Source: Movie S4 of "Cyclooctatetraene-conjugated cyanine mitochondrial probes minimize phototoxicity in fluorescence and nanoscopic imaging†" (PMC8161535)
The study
The authors make cyanine dyes joined to a triplet-state quencher, cyclooctatetraene, and test them as mitochondrial stains in living cells, comparing them with commercial MitoTracker dyes.

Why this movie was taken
It is a close-up from time-lapse super-resolution imaging (Hessian structured illumination microscopy) of living COS-7 cells. The opening view has two panels: cells stained with MitoTracker Red CMXRos (left) and with PK Mito Red, the new dye (right). The movie then goes to a single enlarged view of one mitochondrial region; the paper's matching figure suggests this comes from the PK Mito Red panel, but the close-up carries no dye label. Grey-white signal is dye in mitochondria, showing the inner membrane and its folds (cristae). Excitation 561 nm, 7 ms exposure, 10 final images per second; frame numbers are printed (frame 20 = 1.9 s, last frame 360). Scale bar 2 µm in the opening view, 200 nm in the close-up.

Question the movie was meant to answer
Does the mitochondrial inner membrane in this region change shape over tens of seconds, and if so how, where and how fast?

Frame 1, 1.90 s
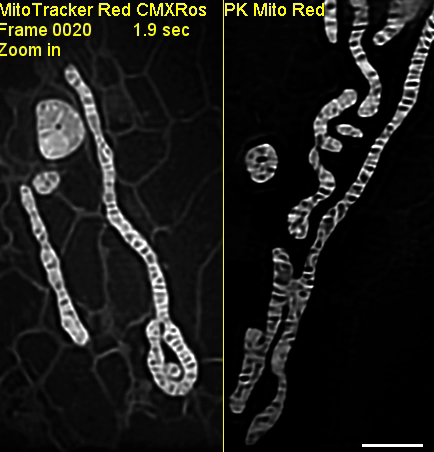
The COS-7 cells' mitochondria are each enclosed by a smooth outer membrane around an inner membrane that folds inward as cristae. From other work, the respiratory chain sits largely in the cristae, ATP synthase dimers curve their edges, and MICOS and OPA1 hold their junctions, yet the folds can still merge, split and slide. Both dyes are cations drawn in by the inner-membrane potential, so well-filled mitochondria are probably still energised. The movie will test whether this membrane remodels over tens of seconds. Illumination is itself a possible cause, since excited dyes can generate singlet oxygen; the cyclooctatetraene is meant to quench the triplet state behind it.

At 1.9 s, both cells keep mostly tubular mitochondria with cristae stacked across the long axis like ladder rungs, most regularly in the long PK Mito Red mitochondrion. Order varies: its neighbours have wider, tilted or net-like cristae, and one is round with dark matrix pockets. In the CMXRos cell, one mitochondrion curls into a loop and another is large and round with few clear folds, perhaps swollen, though one frame cannot say when or why. CMXRos also faintly marks a polygonal network, probably endoplasmic reticulum, suggesting less selective staining. Motion cannot be judged yet.

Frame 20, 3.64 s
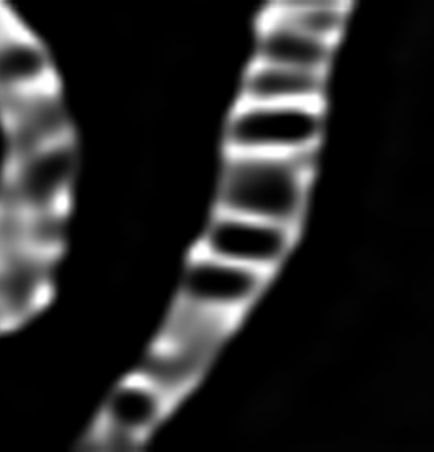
The inner membrane shows no remodelling yet: the view magnifies a held image whose printed clock stays at 1.9 s while visible, and the cristae keep the same pattern throughout. The enlargement runs continuously into the long mitochondrion of the PK Mito Red cell, so the close-up does show that dye.

This gives a starting map. Cristae cross nearly the full width of the tubule, dividing the matrix into dark compartments, with bands roughly 0.20–0.25 µm apart and nearly 0.4 µm across the widest compartment. The thickest bands may be several folds packed too closely to separate. The widest compartment holds a grey haze, perhaps a crista tilted or lying partly out of focus. Beyond the ladder, toward the narrower stretch, the signal is diffuse with a bright spot and few clear cross-folds, so cristae there are probably oblique or crowded. These less regular stretches are places to watch for folds sliding, merging or splitting.

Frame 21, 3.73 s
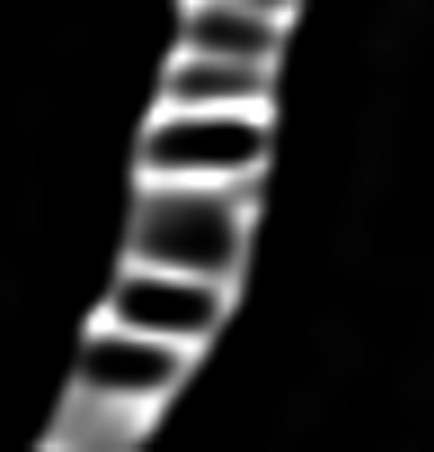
The inner membrane still shows no remodelling: every crista, matrix compartment and wall spot keeps its shape and order, and only the magnification of what appears to be the same held image increases. The apparent widening of the matrix compartments is therefore not swelling, and this interval says nothing yet about how fast the membrane can change.

The larger view does refine the starting map around the widest compartment. The crista bounding it on the side away from the diffuse stretch is strong across most of the tubule, then dims and bends where it meets one side wall. Just beyond that bend, a separate bright spot sits on the same wall. The spot could be a short crista that does not span the matrix, the edge of a tilted one, or simply a local thickening of dye-rich membrane. If folds here do branch, extend or merge, this junction is a plausible place, but that is a guess until live frames resume.

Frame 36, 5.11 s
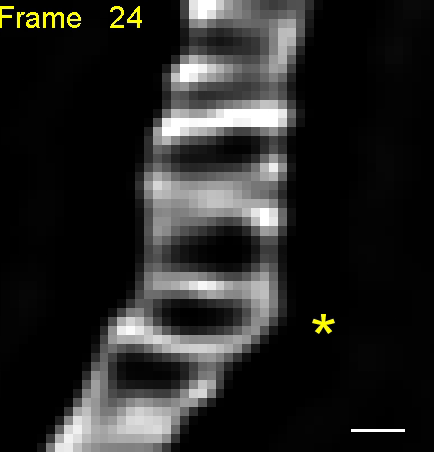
The inner membrane is now clearly moving: between printed frames 21 and 24, about 0.3 s, the crista bordering the widest matrix compartment changes from a sharp band into a broad grey one. It spreads into that compartment, narrowing its dark matrix, and now reaches toward the bright wall spot flagged earlier, while a second spot appears on the same wall at the fold's other edge. The fold may be tilting, or starting to fork between two wall attachments. The thick crista farther from the kink stays bright, but the thin one beyond it briefly loses half its span, so flexing is not confined to one fold.

At the same time the tubule begins to protrude beside the authors' asterisk. The wall there moves out by roughly 0.13 µm, the opposite wall follows by about half as much, and the walls beyond the thick crista hold still, so this is a local outward push or pull rather than drift. The two cristae nearest the kink keep their order. Cytoskeletal or ER forces could drive it, but neither is visible here. Whether it caused the crista change is unknown, and three frames cannot show whether it lasts.

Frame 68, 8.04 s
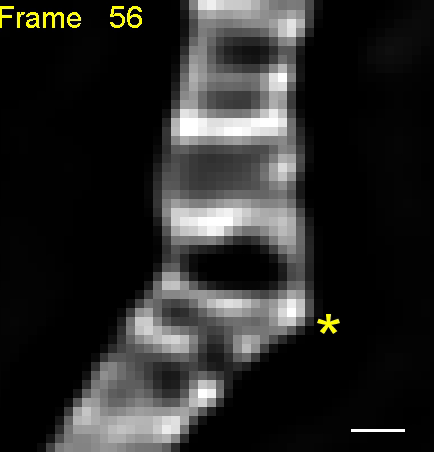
The mitochondrion draws out a transient protrusion beside the asterisk twice within about 3 s. The kink's outer wall bows to roughly 0.18 µm by frame 34, falls back to 0.06 µm by frame 39, re-emerges within 0.2 s and reaches 0.2 µm by frame 56. The opposite wall stays within about 30 nm, so one wall is being drawn out rather than the whole tubule bending. A point pull by a motor or ER contact is plausible, though neither is visible.

Two folds remodel meanwhile. The broad crista switches its slant: by frame 29 it reaches the wall spot farther from the kink, by frame 40 mainly the nearer one, and by frame 56 it has gathered into a band roughly 0.1 µm nearer the kink, leaving the farther spot on the wall. Crista junctions may slide or re-form, but out-of-plane rotation remains possible. At the kink, a continuous crista becomes two stubs facing each other from opposite walls. A gap shows by frame 35, is fainter at frame 40 after the protrusion collapses, and is clear at frame 56, apparently joining adjacent matrix compartments. Protrusion may tilt or strain this fold, so a true break is unproven. The thick crista stays intact and the straight stretch keeps its width, making the change local rather than general swelling.

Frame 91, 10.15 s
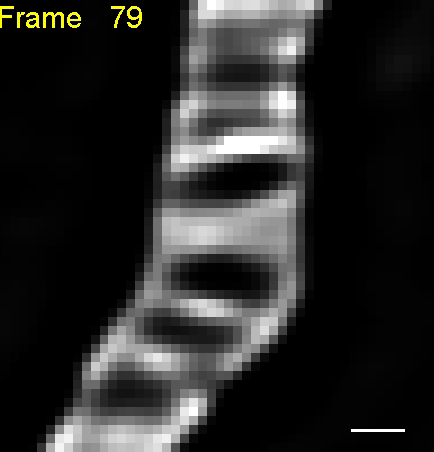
The protrusion slowly subsides, its bow falling from about 0.2 µm at frame 57 to 0.12–0.14 µm by frames 71–79, while the cristae keep changing. The broad crista is switching between configurations rather than settling, so its earlier shift toward the kink was not lasting. By frame 60, within 0.4 s, an oblique arm again links it to the wall spot farther from the kink. A spot then shows on the opposite wall (frames 64–67), and by frame 71 the fold has widened toward that side into a dimmer wedge, about 0.2 µm thick by frame 79. Dye spread over more width suggests a tilting sheet or two closely spaced folds; added membrane is possible but unproven.

Near the kink, the facing stubs stay separated through frame 71, and by frame 79 faint signal spans much of the gap. The gap also faded when the protrusion collapsed around frame 40, which favours strain-dependent tilt over permanent scission, though rejoining is possible. The thin crista beyond the thick one dims to haze at frames 71–73 and is a faint rung again by frame 79. The thick crista remains continuous, tilting and moving roughly 0.08 µm toward the kink along with the folds beyond it, so part of this motion is probably tubule-wide sliding.

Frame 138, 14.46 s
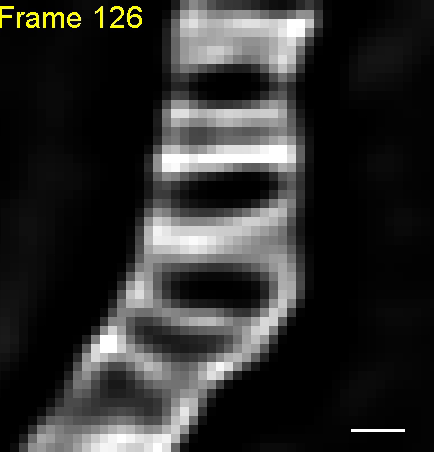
The inner membrane is pulled into its sharpest protrusion yet. From frame 84 the wall beside the asterisk moves out, and at frames 90–92 it forms a pointed tip with concave flanks, its bow reaching about 0.26 µm. By frame 93 it has collapsed to 0.15 µm, most of the loss within 0.2 s, and a smaller tip flashes at frame 102. The opposite wall stays almost still. A tent-like point that springs back fits a brief pull at one spot. In COS-7 cells, KIF5B-driven mitochondrial tubules arise mostly at ER contacts (PMC7478960), but no motor or ER strand is seen at this tip.

The cristae change around it. The broad crista resolves into a fork, with one root on the wall opposite the bulge and two arms toward the bulging wall. Both arms show at frame 87, the arm farther from the kink dominates at frame 95, the nearer regains signal at frame 103, and the farther dominates again from frame 110 to 126. The arms are probably redistributing membrane or tilting; fission and fusion are not resolved. At the kink, the facing stubs are apart at frame 87, yet form a continuous oblique fold at frames 102–110, present though dimmer at 126. It looks joined even during the frame 102 tip, so protrusion alone does not explain the gap. The thin crista blurs and slants at frames 108–110, then recovers. The thick crista stays intact, shifting about 40 nm toward the kink, and the straight stretch is about 30 nm wider, so slight broadening may have begun.

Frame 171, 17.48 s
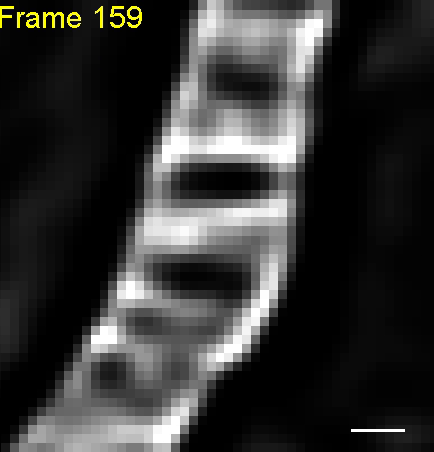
The inner membrane is losing its ladder order at two sites. Near the kink, two oblique folds are sharp through frame 137. By frame 143 both stop short of the bulging wall, and a dark passage apparently connects the matrix around their ends. At frame 148 an arm reaches inward from the bulging wall, and by frame 153 both folds blur into grey signal, only partly regained at frame 159. Any rejoining at the kink was therefore temporary. Folds here may be detaching and reconnecting, or tilting out of plane.

The thin crista beyond the thick one, which had blurred briefly before, now breaks up for longer. It becomes beaded by frames 137–143, then loses its continuous band; by frame 159 a central patch abuts the thick crista. This could be a partial merger, but the spacing is too fine to exclude tilt. The thick crista stays intact, and the fork, diffuse at frame 143, returns to its farther arm by frame 148. The dark compartments on either side of the fork persist and the tubule's width holds steady, so remodelling remains local, even as the kink softens.

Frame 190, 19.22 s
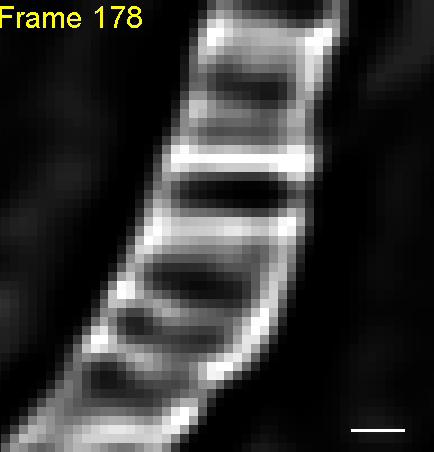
The thin crista beyond the thick one separates from it again, so the possible merger at frame 159 did not last. Its central patch spreads into a grey haze against the thick crista by frame 165; a darker strip of matrix then opens between them, clear by frames 175–178, leaving a dim band beside a wall spot. Recovery within about 2 s fits a flexible sheet tilting or briefly touching its neighbour better than stable fusion, though the two folds were too close to exclude short-lived fusion. The dimness suggests it is still tilted or incomplete.

Near the kink, two oblique folds regain definition from their persistent wall spots but fade before the bulging wall, so stable roots with mobile free ends are plausible. The forked crista blurs around frames 165–169, then sharpens into a straighter band along its farther arm. The thick crista stays continuous, moving about 40 nm toward the kink with the matrix compartments beside it, probably tubule-wide sliding rather than local remodelling.

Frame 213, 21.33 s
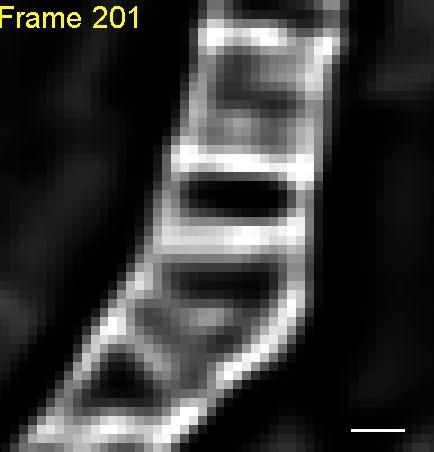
The two oblique folds near the kink now part ways. The one nearer the fork starts as a short arm on its wall spot, becomes a cross-tubule bar by frame 193, and by frame 201 is a patch in mid-matrix, with only faint grey towards either wall. A detached cristal vesicle is possible, but a sheet tilted so that its stalks leave focus would look the same. The other fold keeps its root and steepens, closing off a triangular matrix compartment. Both roots also shift along the wall towards the fork by roughly 50–80 nm, so "stable roots" was too strong.

The fork's remaining band loses contact with the bulging wall at frames 182 and 193–197, regaining it at 186–189 and 201: a flexible edge rather than lasting scission.

Remodelling also appears farther from the kink. Between frames 197 and 201, the thin crista breaks into haze around a central patch, while the broad crista beyond it sharpens and grey signal enters the compartment between them. The thick crista and its dark neighbouring compartment persist. Outside the mitochondrion, faint strands, probably ER, now stand out that were absent at the start. Dye may be leaking from the membrane, or the display may be compensating as mitochondria bleach.

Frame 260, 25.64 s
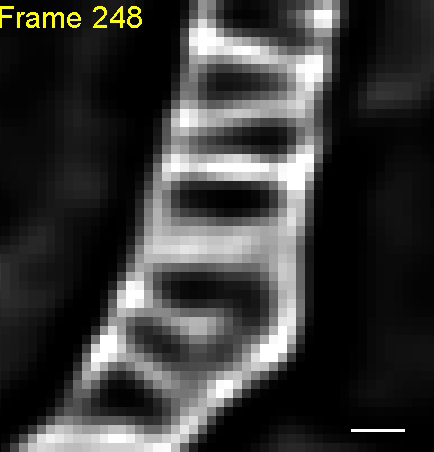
The thin crista rebuilds itself as a rung, so the loss of ladder order beyond the thick crista was reversible within about 4 s. Its central patch gives way by frame 209 to a bright root on the wall opposite the bulge. At frames 217–225 grey signal slants from near that root, close against the thick crista, toward the bulging wall, with a dark pocket of matrix opening at the bulging side. That pocket then spreads, and a faint crista separates two compartments at frame 240; it slants and dims at 243–245 and is a sharper rung by 248. A sheet swinging to and fro about an oblique tilt fits this well; detachment and rejoining remains possible.

The tubule itself is broadening. Along the straight stretch its walls now lie about 0.45 µm apart, against 0.35 µm at the start, after allowing for its lean. Mild swelling, flattening or shortening could each do this, so recovery of one rung does not rule out light stress.

Near the kink, the mid-matrix patch persists, and by frame 248 a faint stalk links it to its wall root, weakening the detached-vesicle reading. The fork's band keeps fading short of the bulging wall and is broad and dim at frame 248. The thick crista stays continuous.

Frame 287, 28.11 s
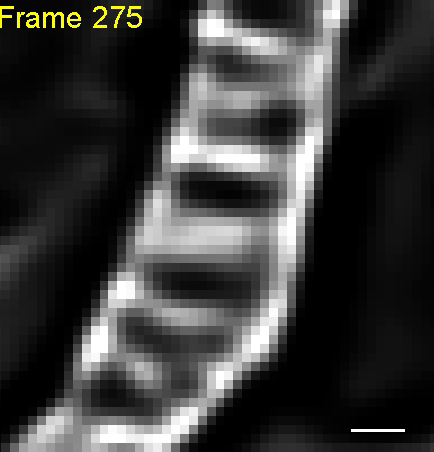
The two folds near the kink now look like sheets rooted on one wall with free inner edges. Their inner ends blur together around frames 257–261, then separate. By frame 275 the former mid-matrix patch is an oblique fold joined to its own wall root, further weakening the detached-vesicle reading. Its neighbour nearer the kink has shortened to an arm ending in mid-matrix, so a darker passage probably links the compartments along the bulging wall.

The forked crista's band also ends short of that wall from about frame 261, a longer separation than before, though a tilted edge could look the same. The thin crista's recovery did not last: it slants and dims by frame 261 and is a central haze at frame 275, which fits repeated tilting.

Meanwhile the kink softens, and the thick and forked cristae slide together roughly 40 nm away from it, reversing their earlier drift. The compartment between them stays dark and similar in length along the tubule, although the tubule remains about 0.1 µm wider than at the start.

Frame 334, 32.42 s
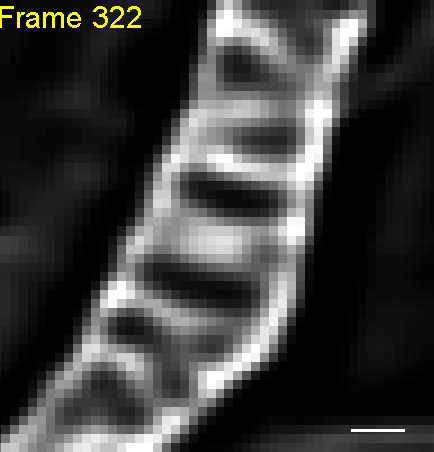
The forked crista now loses its most durable feature, its root on the wall opposite the bulge. The band still meets that root at frames 291–306, but by frame 314 its signal has gathered into a bright central patch, and at frame 322 only grey links it to either wall. This is the third fold to take this form; because the other two regained a wall connection, a tilted sheet is likelier than a detached vesicle.

The thin crista swings again, from haze to a slant at frame 291, a rung by frames 299–306, then broad haze by frame 314. That repeats its earlier cycle and again fits reversible tilting. The two folds near the kink keep their roots, while their inner ends sweep and blur.

From frame 314 the thick crista and the broad one beyond the thin crista slant together as the tubule leans, so part of this tilt is probably mechanical. The thick crista stays continuous, though fainter at one end. The compartments beside the fork stay dark, and the tubule has stopped broadening, its walls holding about 0.46 µm apart.

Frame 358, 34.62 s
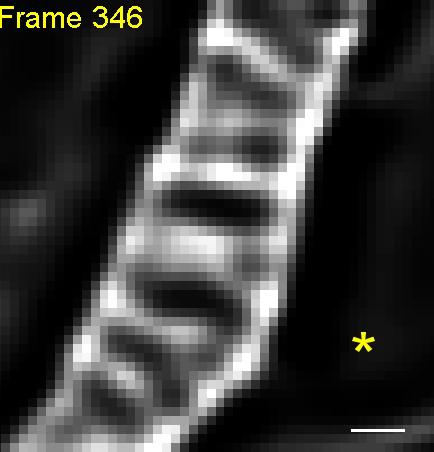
The forked crista regains its connection to the wall opposite the bulge, so the root lost around frame 314 came back within about 3 s, again favouring a tilting sheet over a detached vesicle. Its patch is diffuse at frame 326. At frame 330 a thin arm curves from the patch to the bulging wall, below a small dark pocket of matrix beside the wall spot. The arm fades, but by frames 342–346 bright signal reaches the opposite wall. The pocket remains, so the edge facing the bulge is still free or tilted out of focus.

The thin crista passes through another brief cycle, a faint rung at frame 334 and central haze by frame 346. The thick crista regains its faint end and levels out, while the broad crista beyond the thin one straightens at frame 334 and slants again. Their slants no longer match, so I overstated shared mechanical tilt; each fold can also pivot separately. Near the kink, both folds stay oblique with changing inner ends. The main dark compartments persist in a tubule that remains broader than at the start.

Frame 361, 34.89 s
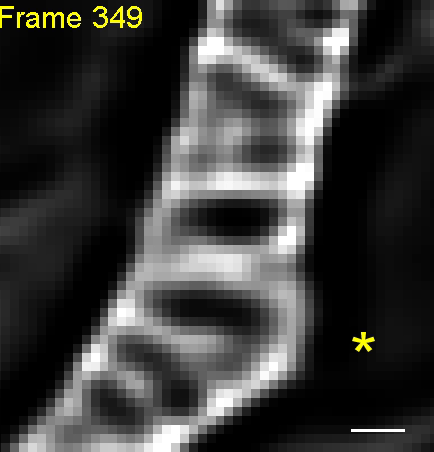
A new protrusion begins beside the asterisk, this time carrying the tubule with it. The tubule is almost still through frame 347. Over the next 0.2 s the wall at the kink moves outward by roughly 0.1 µm, the opposite wall follows by about half as much, and the stretch beyond the thick crista hardly moves. This resembles the first event in size and speed, so an outside pull or push remains plausible. No motor can be seen; a faint strand, probably ER, meets the far stretch on the same side, but not the tip of this bulge.

The thick crista levels further and shifts about 40 nm toward the kink, with the fork moving similarly. The fork's pocket beside the bulging wall fills with grey, so its free edge may be touching that wall again, although movement during acquisition could blur this and the dimmed wall. The folds near the kink keep their roots and order, so fast protrusion need not break a fold. The dark compartments persist, making this sudden flare mechanical rather than swelling, which would be slower.

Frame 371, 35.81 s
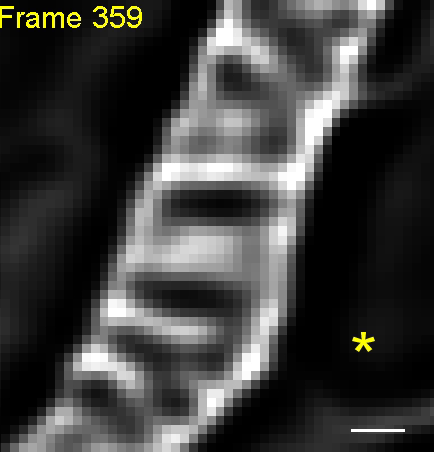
The protrusion is large but brief and springs back. The wall at the kink keeps moving out until frames 354–355, about 0.24 µm beyond its frame 347 position, while the opposite wall follows by 0.11–0.15 µm, so the tubule is both bent and locally drawn out. It then collapses: within roughly 0.5 s the bulging wall retreats by about 0.2 µm and the opposite wall follows. The far stretch leans the other way and gains a sharp corner on its wall where a faint strand, probably ER, meets it. Release of a pull at the kink, or a new one through that contact, could explain the recoil, but the movie shows no force directly.

The cristae ride through it without losing their order. The thick crista stays an unbroken rung, sliding about 40–50 nm away from the kink. Both folds near the kink keep their wall roots and sharpen as the bulge collapses, their inner ends still free. The fork's band broadens and dims, its bright part still short of the bulging wall, so the contact I suggested at frame 349 remains unproven. The thin crista is still a central haze.

With the movie nearly over, the inner membrane has remodelled locally and largely reversibly, within tenths of a second to seconds; tilt and true fusion or scission remain hard to separate.

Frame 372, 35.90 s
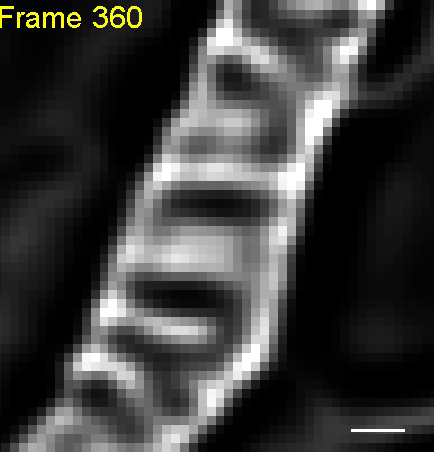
The tubule is finishing its recoil: the bulging wall beside the folds near the kink draws in by about another 20–30 nm in 0.1 s, and the wall root of the fold nearer the fork shifts the same way. That is no more than one camera pixel, so only the direction, which continues the earlier retraction, is meaningful. The cristae keep their order. Both folds stay rooted with free inner ends, and the fork's band remains broad and short of the bulging wall. The thick crista dims mid-span but is unbroken, a change no larger than frame-to-frame flicker.

Over about 34 s, then, this inner membrane kept changing shape locally, by repeated protrusion at one spot and by tilting, pivoting and apparent detachment and rejoining of cristae. The tubule also broadened by about 0.1 µm, so the persistence of dark compartments does not exclude mild swelling. Whether any fold truly fused or split is unresolved, and without an unilluminated comparison a contribution from light cannot be excluded.

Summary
COS-7 mitochondria enclose the matrix with an inner membrane folded into cristae, which from other work carry much of the respiratory chain. At 1.9 s, the long PK Mito Red mitochondrion has ladder-like cristae; the magnification up to about 3.7 s uses a held image, and live frames follow from about 4.8 s. From printed frame 21 one wall repeatedly protrudes beside the authors' asterisk: it bows out by frame 34, collapses by 39, re-forms by 41, peaks near 57, is drawn to a point at 90–92, flashes again at 102, and makes a last large excursion at 348–357. Meanwhile one crista broadens, shifts its wall contact (29–56) and resolves into a fork (87). Near the kink, a fold parts into facing stubs by 56, looks continuous by 102–110, then gives way to oblique folds with wall roots and mostly free inner ends. A thin crista repeatedly turns to haze and back into a rung, while its thick neighbour stays a recognisable rung. The fork loses a root at 314–322 and regains it by 342–346. The ladder drifts about 0.2 µm toward the kink, and the tubule slowly broadens.

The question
Yes: the inner membrane changes shape locally, repeatedly and often reversibly. The clearest change is transient protrusion at one spot, up to about 0.26 µm in frames 90–92, growing over 0.2–1 s and collapsing within 0.2–0.5 s. The opposite wall stays nearly still in the earlier events and follows partly in the last. Cristae change within 0.2–1 s, with cycles of about 2–5 s, mainly the fork, the folds near the kink and the thin crista. The movie answers whether, where and how fast, but only partly how: in one optical plane, tilting cannot be separated from true fusion or scission. Other live imaging counted such events only if they lasted over 2 s (PMC7603527).

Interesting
The protrusion keeps returning to the same place and springs back, as if something grips one spot. In COS-7 cells, KIF5B pulls thin tubules from mitochondria mostly at ER contacts (PMC7478960). A faint strand, probably ER, meets the far wall late on, but none is seen at the tip, so this is a guess. Co-imaging ER and microtubules, with nocodazole or KIF5B depletion, would test it.

The walls of the straight stretch move from about 0.35 to 0.46 µm apart, mostly by frame 260, while faint strands appear around it. In the full-field recording, PK Mito Red mitochondria generally broaden over the same time, whereas CMXRos ones swell into beads joined by threads. Gentle swelling from light or dye load is plausible, milder than with CMXRos; flattening or shortening is possible, and the strands could be dye leakage or display compensation. The broadening is clear, the cause not. Volumetric imaging at lower light doses, with an unilluminated control, would decide.

Neighbouring cristae differ in mobility: the thick one persists while the thin one dissolves and re-forms. The thick one may be several stacked folds, or better anchored by MICOS or OPA1. Tagged MIC60, with MIC60 or OPA1 depletion, would test that.

